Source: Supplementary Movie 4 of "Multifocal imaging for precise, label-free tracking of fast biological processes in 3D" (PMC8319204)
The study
The authors build a label-free, dark-field multifocal imaging system. An adapter with lenses of different focal power splits the microscope light into four paths, so one high-speed camera records four focal planes at the same moment. They apply it to specimens from whole animals to single cells.

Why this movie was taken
It is one of a set of demonstrations at different magnifications, here a swimming human sperm cell, purified by swim-up, at 32x (20x objective, NA 0.5, with a 1.6x magnification changer). There is no stain or fluorescent marker; colours appear to be a display scale for scattered-light intensity (dark purple low, yellow-white high). Five panels in a row show the same field: the four left of the white line appear to be the four focal planes (depth order not stated), and the one on the right appears to be the extended depth-of-field (EDOF) image computed from them. The printed clock runs from 0.000 to 0.916 s over 459 frames, about 2 ms per frame. Scale bar 20 µm.

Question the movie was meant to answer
How do the cell's position and flagellum shape change over time, and how does the cell look in each plane and in the combined image?

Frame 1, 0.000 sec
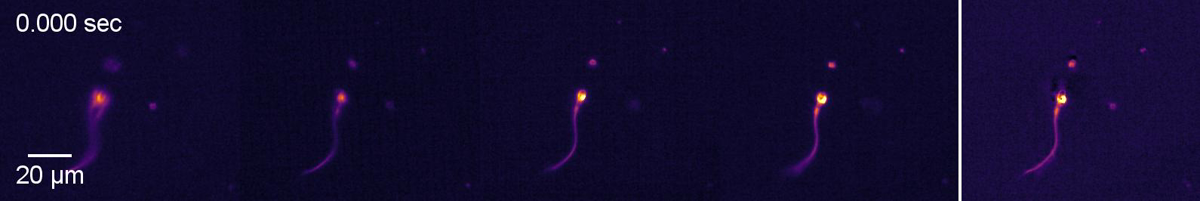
A human sperm is a motor driven by one flagellum. Its head, a few micrometres long, carries densely packed DNA and the acrosome. Behind it, the midpiece wraps mitochondria around the start of the axoneme, and the principal piece makes up most of the tail. From other work, dynein arms use ATP to slide the nine microtubule doublets of the axoneme past each other; regulated sliding becomes bends that travel toward the tip, pushing fluid back and the cell head-first. Human sperm typically beat around 10-20 times per second and often out of plane, so a single focal plane loses part of the tail. Four simultaneous planes, about 2 ms apart in time, should capture both the beat and the cell's progress.

Here the flagellum is caught in a shallow S: nearly straight behind the head, then curving to one side, with about 40 µm of tail visible. The compact head scatters most strongly, and the scattering fades along the tapering tail. The head is crispest in the third and fourth planes, while the distal tail looks thinner in the second and third, so the cell is probably tilted in depth. The shape suggests an active beat, but one frame cannot show bend propagation or swimming.

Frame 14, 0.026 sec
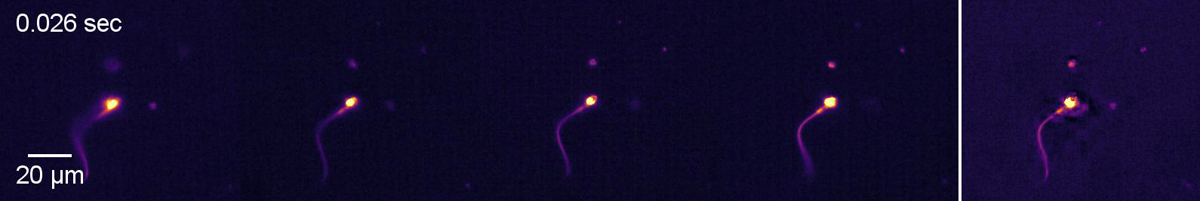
The flagellum is actively beating, with bends travelling from head to tip. The bend that curved the distal tail at the start moves outward and is almost at the tip by 0.026 s, while an opposite bend in the proximal tail steepens steadily. Probably dynein activity is switching between opposing sets of doublets, so each new bend forms against the one ahead of it. No full cycle has been completed, so beat frequency cannot yet be read.

The head pays for this sideways push: it swings laterally by about 4 µm and tilts strongly, so the proximal tail now leaves it at an angle. Measured along the cell's mean swimming path it also gains about 1.4 µm, so most of the movement is recoil (yaw), with a little progress inside it.

The head goes from diffuse to compact and intense in the first plane and brightens in the other planes too. Brightening in all planes at once favours the flattened head rolling to present a different face to the light over a simple move in depth, though tilt could add to it.

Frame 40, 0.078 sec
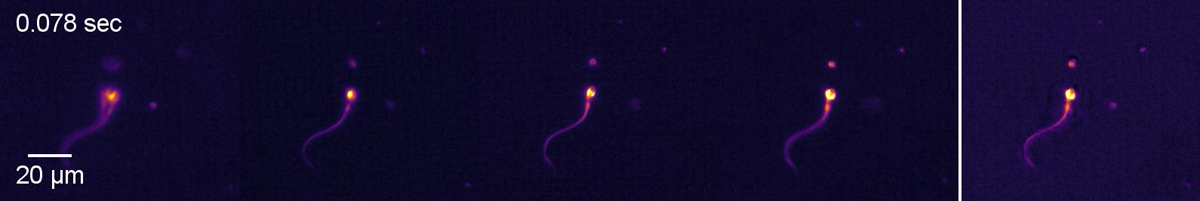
The flagellum carries the previous proximal bend to its end and builds the next ones behind it. The bend apex moves from about 20 to 35 µm behind the head by 0.054 s, sharpening into a distal hook, roughly 550 µm/s in projection. The hook then unwinds, and a second, gentler bend of the same sense passes 20 µm at about 0.064 s. By 0.078 s a bend of opposite sense has formed just behind the head, making an S. Probably doublet sliding has switched sides at the base while distal dyneins finish the older bend.

The beat is not flat. In the first plane, the distal tail is sharp early on, but by 0.060 s the proximal tail is sharper; the tip then shows as a bright spot, probably seen nearly end-on.

The head gains about 2.5 µm along its mean path while swinging back about 2.5 µm sideways, so some strokes yield thrust and roughly as much movement is recoil. Its scattering peaks around 0.044-0.060 s and then fades in all planes, with the first plane again diffuse. That fits rolling better than a depth wobble.

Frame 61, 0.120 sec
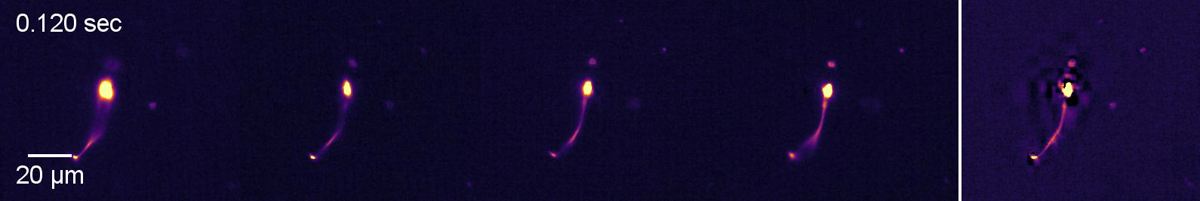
The bend that formed behind the head now runs out to the tip, curving the opposite way to the two before it. Its apex moves from about 20 µm behind the head at 0.092 s to 35 µm by 0.118 s, roughly 600 µm/s in projection, sweeping the distal tail sideways before the tail straightens. Bends have crossed the 20 µm point at about 0.028, 0.064 and 0.092 s, but the first two curved the same way. In projection the bends do not simply alternate, so the interval between opposite hooks does not give the beat frequency.

The depth component travels too: in the first plane the sharp stretch of tail moves tipward, while in the fourth the proximal tail sharpens and the distal tail blurs. By 0.120 s the projected tail is shorter and the tip bright in all planes, probably running along the optical axis.

The head gains less than 1 µm along its path and swings back about 2.5 µm sideways. Its scattering rises in every plane, favouring roll or tilt over refocusing alone, although display saturation limits this; the dark patches around it in the EDOF are probably reconstruction artefacts.

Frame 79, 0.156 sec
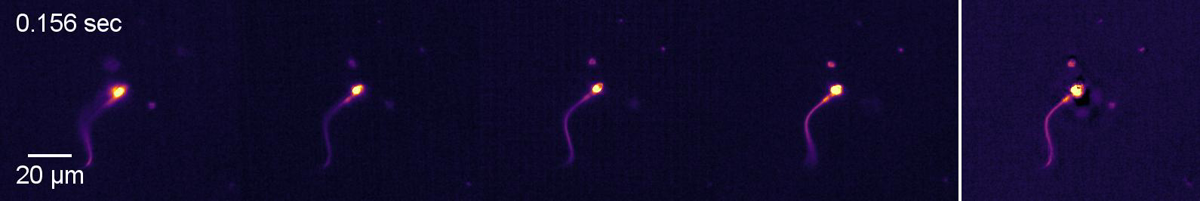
The flagellum finishes a second bend to the same side and launches the opposite one. The older bend passes 20 µm behind the head at about 0.126 s and 30 µm by 0.134 s, forming a hook that swings the tip sideways and then unwinds. From about 0.138 s, a counter-bend grows behind the head, its apex about 20 µm back by 0.156 s, probably as sliding switches to the other doublets. Five bends have now crossed 20 µm, 28-36 ms apart: two one way, two the other way, and now the first way again. If each is a half-beat, the rate is about 15 Hz, but the paired senses need explaining.

The head yaws about 3-4 µm sideways and tilts, and meanwhile gains nearly 3 µm along its mean path, so this swing carries thrust as well as recoil. Its scattering dips around 0.138 s, becoming ring-like in the fourth plane, then recovers as an elongated spot. Rolling from flat face toward edge could explain this, with a depth shift contributing.

The tip's bright spot disappears by 0.126 s as it swings away, supporting an end-on view. The distal tail is sharper in the first plane and the proximal tail in the fourth, so the flagellum still spans depth.

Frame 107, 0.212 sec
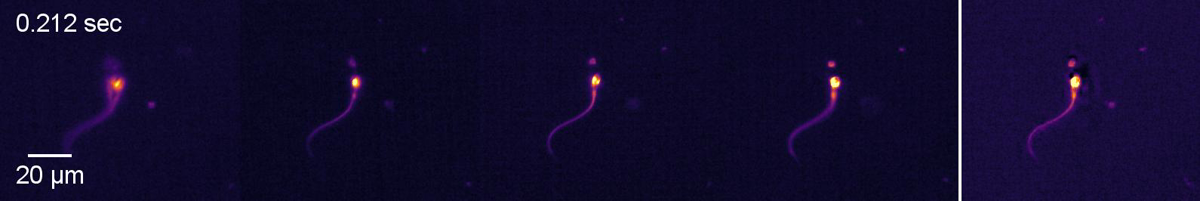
The flagellum sends one bend out through the tip and launches another behind it. The older bend's apex moves from about 20 to 35 µm behind the head by 0.182 s, roughly 550 µm/s in projection, sharpening into a hook as the tapering tail yields more easily. By 0.194 s the tip is a bright spot, again probably end-on. A second hook, curving to the same side, reaches about 30 µm by 0.202 s, while an opposite curve forms behind the head.

Same-sided hooks only about 30 ms apart have now appeared again, so projected bends come in pairs: either the intervening opposite bend lies in depth, or the cell rolls between bends. If each hook is a half-beat, the rate is about 14-17 Hz.

The head barely moves until 0.184 s, then swings about 2.5 µm sideways while gaining about 1.5 µm along its path, so thrust appears pulsed and recoil is larger here. Its scattering peaks near 0.166-0.174 s, then falls, again consistent with roll. The forked neck in the first plane is probably defocus.

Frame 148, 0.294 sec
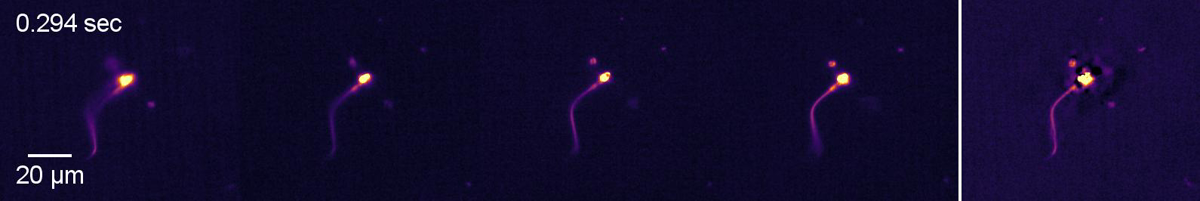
The flagellum keeps sending bends tipward, and by 0.294 s one of opposite sense dominates. The older bend moves from about 12 to 30 µm behind the head by 0.240 s (roughly 650 µm/s in projection), making a distal hook that unwinds by 0.252 s. A second hook to the same side follows by 0.268 s, and behind it a strong counter-bend grows, reaching about 20 µm.

The depth component again travels: in the first plane the sharp stretch moves from mid-tail to tip between 0.226 and 0.252 s. The bright, probably end-on tip recurs at about 0.060, 0.120, 0.194 and 0.252 s. That suggests a cycle near 65 ms, or 15-16 Hz, supporting two projected hooks per beat and the higher frequency estimate.

The head gains less than 2 µm along its path by 0.266 s while drifting about 2 µm to one side. As the counter-bend steepens it swings about 4 µm back and tilts, yet gains another 2.4 µm in half the time, so forward movement is fastest during the swing. Its scattering peaks near 0.252 s, drops at 0.266 s and recovers, probably rolling or rocking with the beat, though a depth shift could contribute.

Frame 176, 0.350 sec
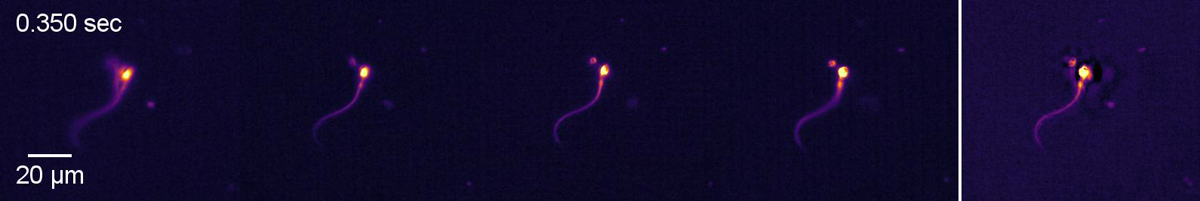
The flagellum completes one distal hook and, about 30 ms later, a second to the same side. The first bend travels from about 20 to 35 µm behind the head by 0.320 s, roughly 550 µm/s in projection, folding the end of the tail sharply before it unwinds. The next reaches about 35 µm by 0.346 s, while an opposite curve forms behind the head, probably as doublet sliding switches again.

The two hooks lie at different depths: the first has a sharp distal tail in the first plane, the second is blurred there and clearer in the second and third. They are probably two phases of one three-dimensional beat. The end-on tip recurs at 0.332 s, lengthening the mean cycle to about 70 ms, or 14-15 Hz.

The head pivots and moves about 2-3 µm, mostly after 0.322 s, again mixing recoil with thrust. Its scattering peaks at 0.304-0.312 s, then falls; such peaks recur roughly once per tip cycle and in all four planes together, favouring rolling or rocking coupled to the beat over defocus.

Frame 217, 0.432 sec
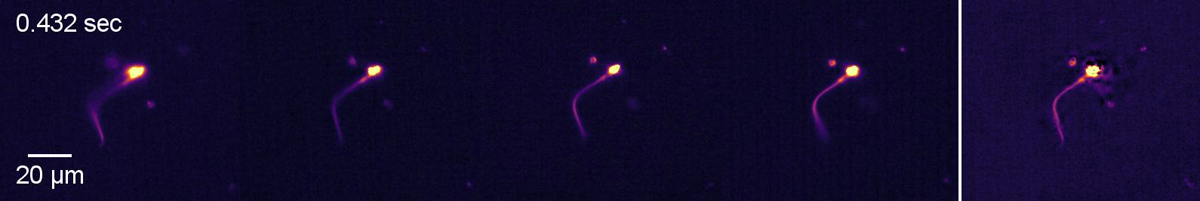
The flagellum sends two more hooks tipward, about 30 ms apart and curving to the same side, then steepens an opposite bend. The first travels from about 20 µm behind the head at 0.360 s to 30 µm by 0.374 s. The second goes from about 20 to 35 µm between 0.394 and 0.408 s, faster than the first in projection, though depth distorts projected speed. The end-on tip recurs at 0.392 s, keeping the mean cycle near 66 ms, or 15 Hz.

A slower rhythm now emerges. The strong counter-bend with a tilted head at 0.432 s nearly repeats 0.156 and 0.294 s, so the whole pattern takes 130-140 ms, two tip cycles. The head's ring-like dim phase, at 0.404 s, instead recurs about every 67 ms. Tail curvature so far varies at about 7.4 and 22 Hz with almost nothing at 15 Hz, which argues against a 7 Hz beat with a strong second harmonic. An alternating 15 Hz beat in a cell rolling once per two beats would give just these two frequencies; a 7 Hz beat with a strong third harmonic would too.

The head gains about 1 µm by 0.392 s, then swings about 5 µm sideways as the counter-bend grows, while gaining nearly 3 µm along its path.

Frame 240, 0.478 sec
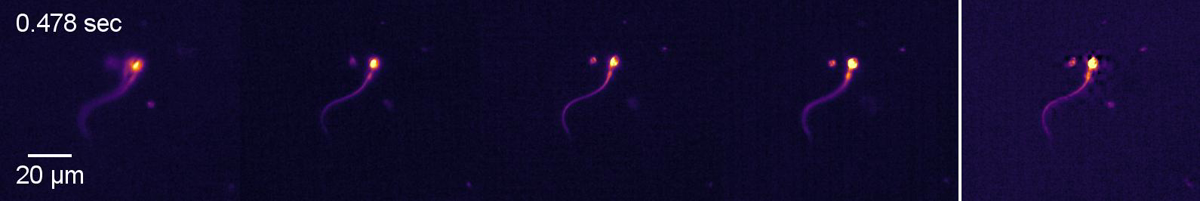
The flagellum drives the strong counter-bend out through its tip and follows it with a second, same-sided bend, repeating the pair seen before. The first moves from about 23 to 35 µm behind the head by 0.456 s, roughly 530 µm/s in projection, folding the distal tail into a short stub. The second reaches about 34 µm along the tail by 0.478 s, behind a reversed curve near the head. The hooks again differ in depth: the first is sharp in the first plane, while the second is blurred there.

The tip is end-on again at 0.462 s. Intervals between these events alternate short and long (about 60, 74, 58, 80, 60 and 70 ms), and every second one falls 130-140 ms apart. This strengthens the case for unequal pairs but cannot by itself separate rolling once per two beats from a slower, non-planar 7 Hz beat.

The head gains about 2 µm along its path and swings back about 2 µm sideways, so both thrust and pivoting contribute. Its scattering peaks at 0.440 s, about 135 ms after the 0.304-0.312 s peak with another peak between, again about two per slow cycle, favouring beat-linked rolling or rocking.

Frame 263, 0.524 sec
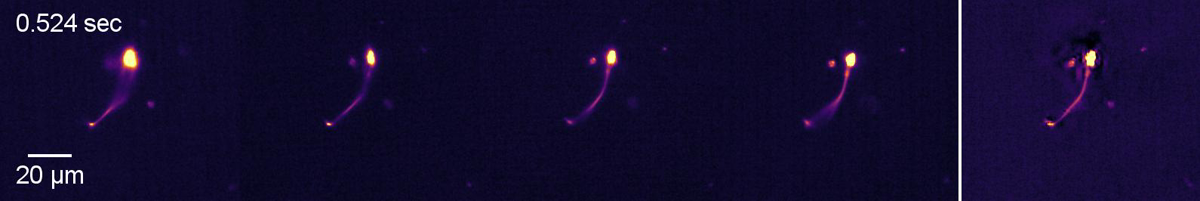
The flagellum now carries the opposite bend, which had formed behind the head, all the way to its tip. The bend's apex moves from about 16 to 30 µm behind the head between 0.494 and 0.516 s, roughly 600 µm/s in projection, as the older distal hook leaves the tip. The proximal tail straightens behind it, then bows gently, probably as doublet sliding switches again.

In the first plane, sharpness runs tipward with this bend: the mid-tail clears first, then the distal tail, while the fourth plane loses the distal tail. The wave therefore has a depth component, ending with the tip probably end-on at 0.524 s. That is 62 ms after the last such event and 132 ms after the one before, so the alternating rhythm holds, still without showing directly whether the cell rolls.

The head gains only about 1 µm along its path while drifting more than 2 µm sideways, so this is one of the slow phases of swimming. Its scattering climbs steadily to saturation in every plane, as it did near 0.120 and 0.252 s, consistent with beat-linked rolling or rocking, though defocus broadens it in the first plane.

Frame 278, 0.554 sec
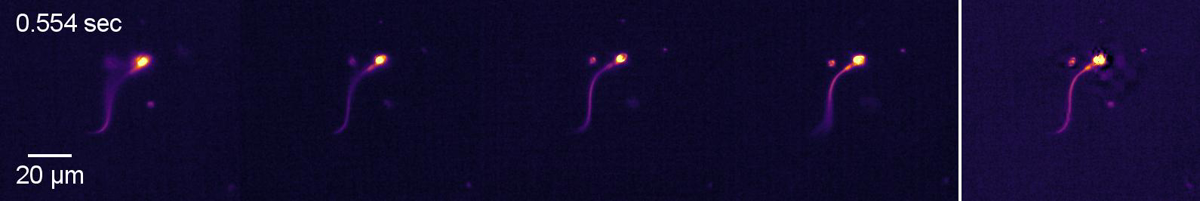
The flagellum repeats the strong yaw phase of its slow rhythm: one bend runs out to the tip while the opposite counter-bend steepens behind the head, probably as dynein-driven sliding switches doublet sets near the base. The older bend passes 20 µm behind the head at about 0.530 s and 35 µm by 0.544 s, faster in projection than the bend before it. Its hook then unwinds as the counter-bend becomes distinct at about 15 µm, leaving an S. The bright, probably end-on tip disappears by 0.534 s as the distal tail swings sideways.

The head swings 3-4 µm sideways and tilts, but it also gains about 2 µm along its mean path, so forward movement is quick here despite the recoil.

The head's scattering falls sharply by 0.534-0.540 s, when it looks ring-like in the fourth plane, then recovers as an elongated spot. Matching dips came at 0.138, 0.266 and 0.404 s, with another dip between each, so the head dims twice per 135 ms pattern. A flattened head turning face-on twice per roll would do this, but a non-planar 7.4 Hz beat that rocks the head is not excluded.

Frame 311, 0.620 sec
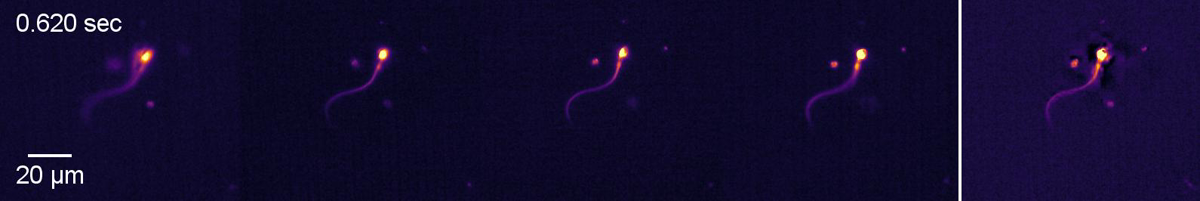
The flagellum again sends a pair of same-sided bends tipward, the fifth pair to curve this way. The first bend's apex moves from about 20 to 35 µm behind the head between 0.566 and 0.590 s (roughly 600 µm/s in projection), folding the distal tail back before it unwinds. The second reaches about 35 µm by 0.616 s, while an opposite curve forms about 15 µm behind the head, probably as sliding switches doublet sets. The first hook is sharp in the first plane and the second blurred there, so their depth difference also repeats.

The tip is probably end-on at 0.598 s, 136 ms after the matching event, keeping the short-long rhythm.

The head moves little until 0.588 s, then pivots and moves about 3 µm, mixing thrust and recoil. Its scattering peaks at 0.576 s, after the 0.524 s peak, and falls by 0.608 s. Two unequally spaced maxima per 135 ms could mean that a flattened head turns edge-on twice per roll. The four planes brighten together, so a depth shift alone is unlikely, but rocking still fits.

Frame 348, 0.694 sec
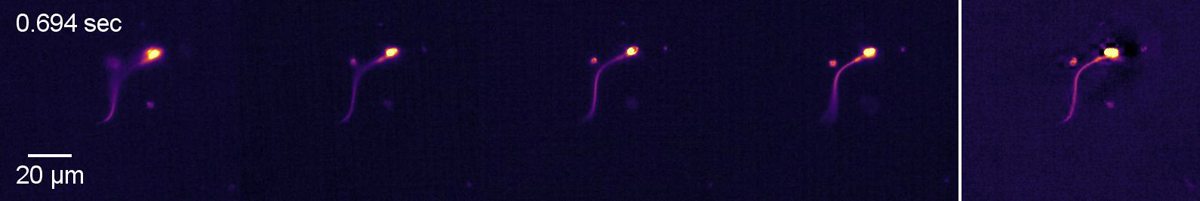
The flagellum goes through the strong yaw phase of its slow rhythm again. The bend behind the head runs from about 12 µm at 0.620 s to 30 µm by 0.644 s. A second bend of the same sense reaches about 31 µm by 0.682 s, and an opposite counter-bend then steepens about 18 µm behind the head.

Sharpness again travels tipward in the first plane, ending with the tip probably end-on at 0.656 s, 132 ms after its counterpart. The head's scattering peaks at 0.644-0.656 s and dips at 0.670 s, also about 132 ms after the matching dip.

Same-sided pairs therefore occur in both senses: two hooks one way, then two the other. Their depth order differs too: in this pair the second hook stays sharp in the first plane and blurs in the fourth, whereas in the opposite pairs the second blurs in the first plane. A 15 Hz beat of alternating bends would project like this if the cell rolled once per two beats, but a non-planar 7.5 Hz waveform still fits.

The head gains about 2 µm along its path by 0.670 s, then swings about 4 µm sideways and gains another 1.5 µm in 24 ms, so the swing does not cost it progress.

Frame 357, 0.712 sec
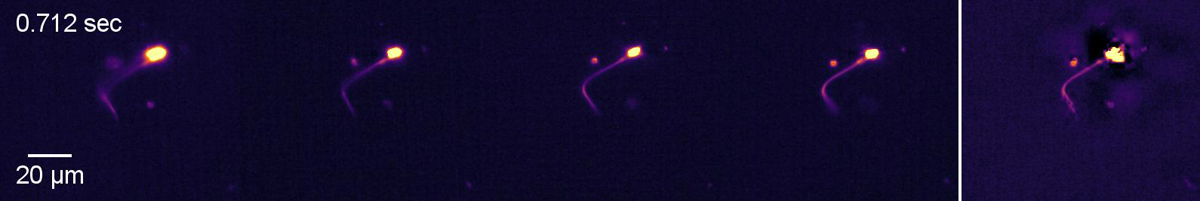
The flagellum sends the counter-bend from the recoil phase out toward its tip, making the first hook of another same-sided pair. The bend's apex moves from about 20 to 30 µm behind the head in 18 ms (roughly 550 µm/s in projection). The older opposite curve leaves the tip by about 0.700 s, and the distal tail then swings across into a sharp hook. The proximal tail straightens behind the bend with no clear new bend yet, so sliding there is probably between reversals.

The distal tail is sharp in the first plane while its end blurs in the fourth, the same depth signature as the first hook in earlier pairs.

The head advances only about 1 µm with little yaw, so this bend has yielded little visible progress so far. Its scattering climbs to saturation by 0.712 s, 136 ms after the 0.576 s peak and 272 ms after the one at 0.440 s. Head orientation or depth thus remains locked to bend phase, but rolling and a non-planar 7.5 Hz beat are still not separated.

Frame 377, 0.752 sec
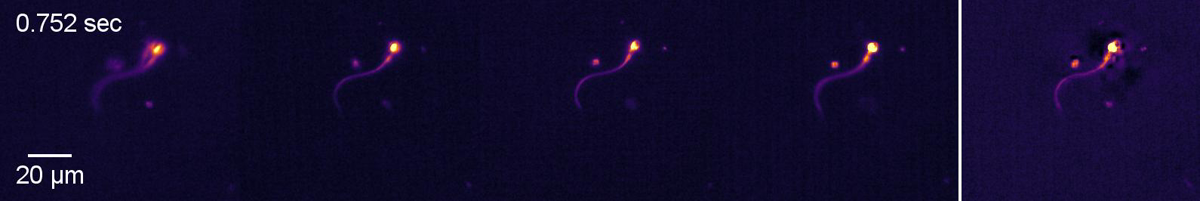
The flagellum completes the same-sided pair begun by the last hook, again about 135 ms after the matching sequence. The first bend runs from about 30 µm behind the head nearly to the tip by 0.732 s, and the tip, a bright spot in the sharper planes, is probably end-on at 0.732-0.738 s. A second, broader bend to the same side is about 17 µm back at 0.732 s and 30 µm or more by 0.752 s. An opposite curve forms about 12 µm behind the head, probably as sliding switches doublet sets. The second bend is again blurred in the first plane and clearer in the middle ones, so the depth difference persists.

The head shifts less than 1 µm until 0.738 s, then pivots. Over the interval it gains a little under 2 µm along its path and swings as far sideways, so thrust and recoil are about equal. Its scattering falls from saturation in all planes while the midpiece region brightens, consistent with roll or tilt more than a depth shift.

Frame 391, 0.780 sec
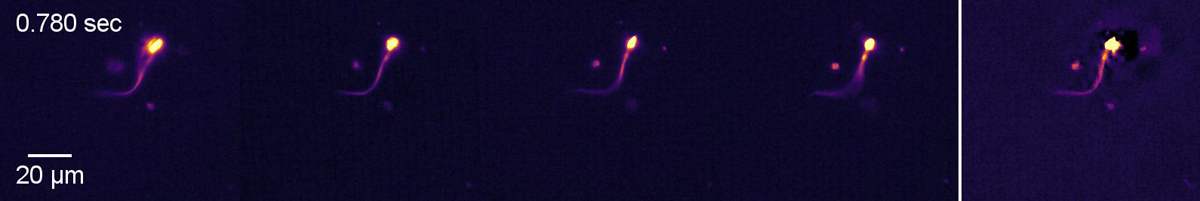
The flagellum carries the bend that had formed behind its head out to mid-tail, while the older, oppositely curved hook leaves through the tip. The new bend's apex moves from about 11 to 22 µm behind the head (roughly 400 µm/s in projection). The distal tail unwinds and is nearly straight by 0.770-0.776 s, then lies at a sharp angle to the proximal tail. The proximal tail straightens behind the bend, with no clear successor yet, so sliding near the base is probably between reversals.

The depth component repeats: in the first plane the mid-tail sharpens as the bend arrives, while in the fourth the bend blurs. The head's scattering rises to saturation, as it did about 132 ms earlier, but the bright, probably end-on tip that then followed is not yet visible.

The head drifts about 2 µm sideways and gains only about 0.6 µm along its mean path, so this is a slow phase of swimming. Rolling and a non-planar 7.5 Hz beat still both fit.

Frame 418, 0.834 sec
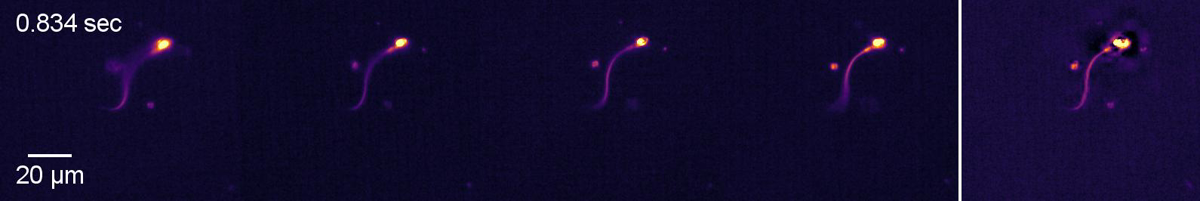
The flagellum runs through the strong yaw phase of its slow rhythm once more. The bend at mid-tail moves from about 23 to 33 µm behind the head by 0.798 s (roughly 550 µm/s in projection), and the tip, absent as a bright spot in the last note, is now probably end-on. A second bend of the same sense travels from about 21 to 36 µm between 0.808 and 0.834 s. Behind it, an opposite counter-bend steepens 15-18 µm from the head, probably as sliding switches doublet sets.

The head gains less than 1 µm by 0.798 s, then swings about 3-4 µm sideways and tilts while gaining about 2.4 µm along its path. As in earlier swings, recoil and the fastest forward movement coincide.

Head scattering peaks near 0.798 s and dips at 0.808-0.816 s, ring-like in the fourth plane. Dips now average about 67 ms apart, two per 135 ms pattern, and all planes dim together. A flattened head that rolls once per pattern would do this; regular rocking of a cell with a non-planar 7.5 Hz beat is less direct but not excluded.

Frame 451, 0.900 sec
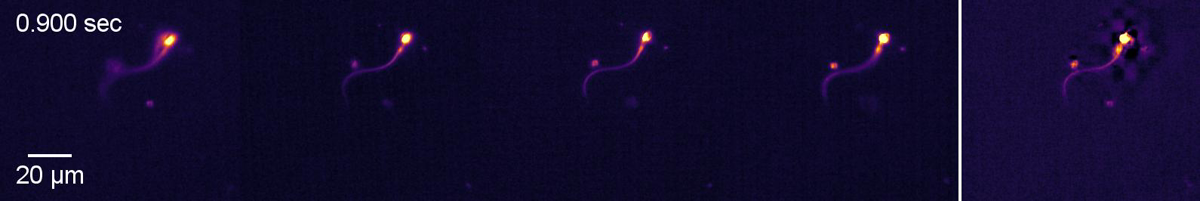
The flagellum sends another same-sided pair of bends to its tip, starting with the counter-bend from the yaw phase. That bend moves from about 20 to 35 µm behind the head between 0.844 and 0.870 s (roughly 550 µm/s in projection), folding the distal tail across before it unwinds. A second bend is about 20 µm back at 0.878 s and past 30 µm by 0.900 s, while an opposite curve forms behind the head, probably as sliding switches doublet sets. The first hook is again sharp in the first plane and the second blurred there.

The tip is probably end-on at 0.878 s. Counting from 0.060 s, the matching events average about 136 ms apart, or 7.3 Hz for the slow rhythm, with some jitter.

The head gains about 1.5 µm along its path while still moving about 2 µm to one side, then after 0.878 s swings about 2 µm back and gains another 1.7 µm. Its scattering peaks at 0.856 s and falls by 0.888 s as the midpiece region brightens, again suggesting roll or tilt. In other human sperm tracked in three dimensions, cells roll steadily one way at about 8 turns per second (PMC8249298), so rolling at this slow rhythm with a 15 Hz beat is the likelier reading, though not proven here.

